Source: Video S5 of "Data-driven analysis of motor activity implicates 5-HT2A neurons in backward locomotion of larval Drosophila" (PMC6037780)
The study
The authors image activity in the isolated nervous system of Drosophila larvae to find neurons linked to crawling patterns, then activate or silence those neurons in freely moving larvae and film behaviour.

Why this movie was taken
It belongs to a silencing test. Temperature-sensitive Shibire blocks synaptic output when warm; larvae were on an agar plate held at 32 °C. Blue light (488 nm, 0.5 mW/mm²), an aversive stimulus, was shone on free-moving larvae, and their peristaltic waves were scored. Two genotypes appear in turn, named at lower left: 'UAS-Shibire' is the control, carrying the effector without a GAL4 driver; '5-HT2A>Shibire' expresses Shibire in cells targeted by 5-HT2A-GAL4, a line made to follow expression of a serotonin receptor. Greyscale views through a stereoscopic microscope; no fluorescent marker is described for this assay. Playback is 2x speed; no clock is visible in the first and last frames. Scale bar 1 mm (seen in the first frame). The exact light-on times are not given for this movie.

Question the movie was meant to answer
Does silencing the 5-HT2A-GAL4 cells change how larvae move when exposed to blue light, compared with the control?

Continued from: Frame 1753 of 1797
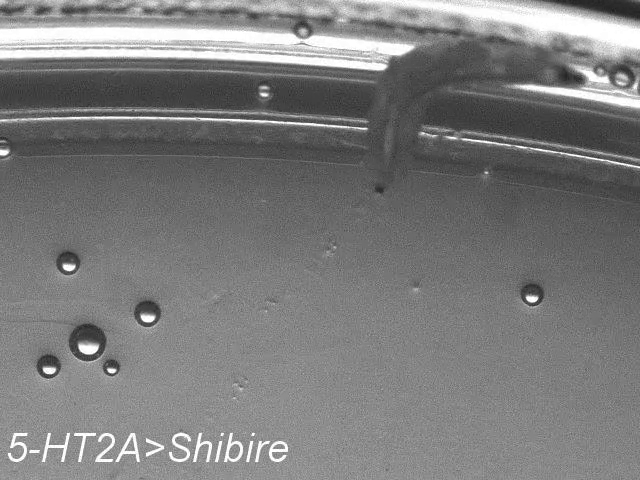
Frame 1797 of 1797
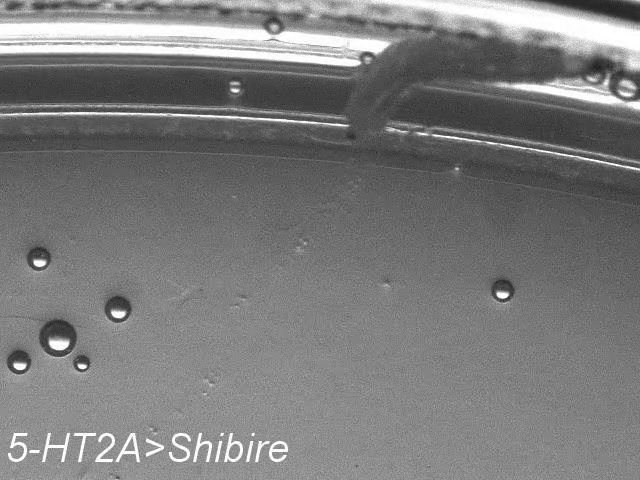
The 5-HT2A>Shibire larva interrupts its strides to probe the wall, then carries one more forward stride through in darkness. Measured against the droplets, the head inches forward by frame 1760, then pulls back about 0.45 mm by 1768 and angles toward the top of the wall, while the tail stays put until 1775. Anterior segments probably shorten on their own here, although wall tilt could exaggerate it. This resembles the recoil under blue light, so head withdrawal without tail retreat is not specific to light.

Propulsion then resumes: the tail steps up about 0.45 mm by 1782, the front is thick and blunt at 1790, and by 1797 the head has shot out nearly 0.9 mm to reach the next wall droplets, with the tail off the open agar. That order fits a tail-to-head wave.

Across the movie, the silenced animal runs, turns and climbs, but no whole-body backing like the control's lit retreat was seen. That fits a role for these cells in light-evoked backing, but with one larva per genotype it remains only a suggestion.

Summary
A larva crawls forward by tail-to-head contraction waves and steers by contracting its anterior muscles unequally. Stride phases fit this: the tail steps up, the front shortens, then the head extends and the mouth hooks leave marks about 1 mm apart. The control ran forward at about 3 mm per 38 frames. Blue light came on at about frame 312. It first cast its head to one side (331), then stepped back about 0.8 mm (349–358), swept its head to the other side and stepped back again (382–388), a retreat of about 1.6 mm, probably by head-to-tail waves. It bent into a U (391–409) and by about 418 was crawling forward on a new course. It ran on after light-off (616–619), reached the rim and turned along it by probing and casting, without backing (802–897).

The 5-HT2A>Shibire larva (from 901) ran at about 2 mm per 38 frames. After light-on (about 1212) its tail slid back about 0.4 mm once (1222–1228) as it halted. It then swept its head from side to side, curled head to tail (1402–1417) and straightened by 1477, with no further tail retreat. It was running again before light-off (about 1520), then climbed the dish wall (1721–1797).

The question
Partly. Under blue light, the control interleaved head casts with two backward steps (331–388), whereas the 5-HT2A>Shibire larva swept its head and curled repeatedly, with only one small tail slip (1222–1477). Its forward strides, bending and light response remained, so a general motor or sensory failure is unlikely. The difference suggests that output from 5-HT2A-GAL4 cells promotes light-evoked backing. However, there is one larva and one light period per genotype, and controls vary: in the paper's companion movies of the same assay, an unsilenced trh-GAL4 larva cast its head without moving its tail back, while another control backed about 0.5 mm. Silencing itself is not shown, and a 5-HT2A-GAL4-only control and a permissive-temperature control are absent here. The result concerns the cells' output, not the receptor.

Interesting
First, the silenced larva pulled its head in without tail retreat under light (1246–1249), running straight into the next sweep, and again at the wall in darkness (1760–1768). In the lit control, similar head withdrawals (358, 388) came with backward tail steps. Anterior withdrawal may be separable from a full backward wave, or a wave may start and fail. Confidence is moderate for the movement, low for the mechanism. Segment-level tracking or motor neuron calcium imaging in both genotypes would distinguish these.

Second, the silenced larva switched bending side about five times under light (1231–1390), against once in the control (331 to 361). Turning may replace backing when backward waves are unavailable, or this animal may simply cast more. In other work, light alone raises pausing and head swinging (PMC2711092). Confidence is low; count sweeps and backward waves across many larvae, using graded light.

Third, both larvae resumed forward crawling before light-off and kept running afterwards, the silenced one faster than at baseline (about 3 versus 2 mm per 38 frames). This could reflect adaptation and lasting arousal. Confidence is moderate for the restart, low for arousal; vary light duration and include sham stimulation.

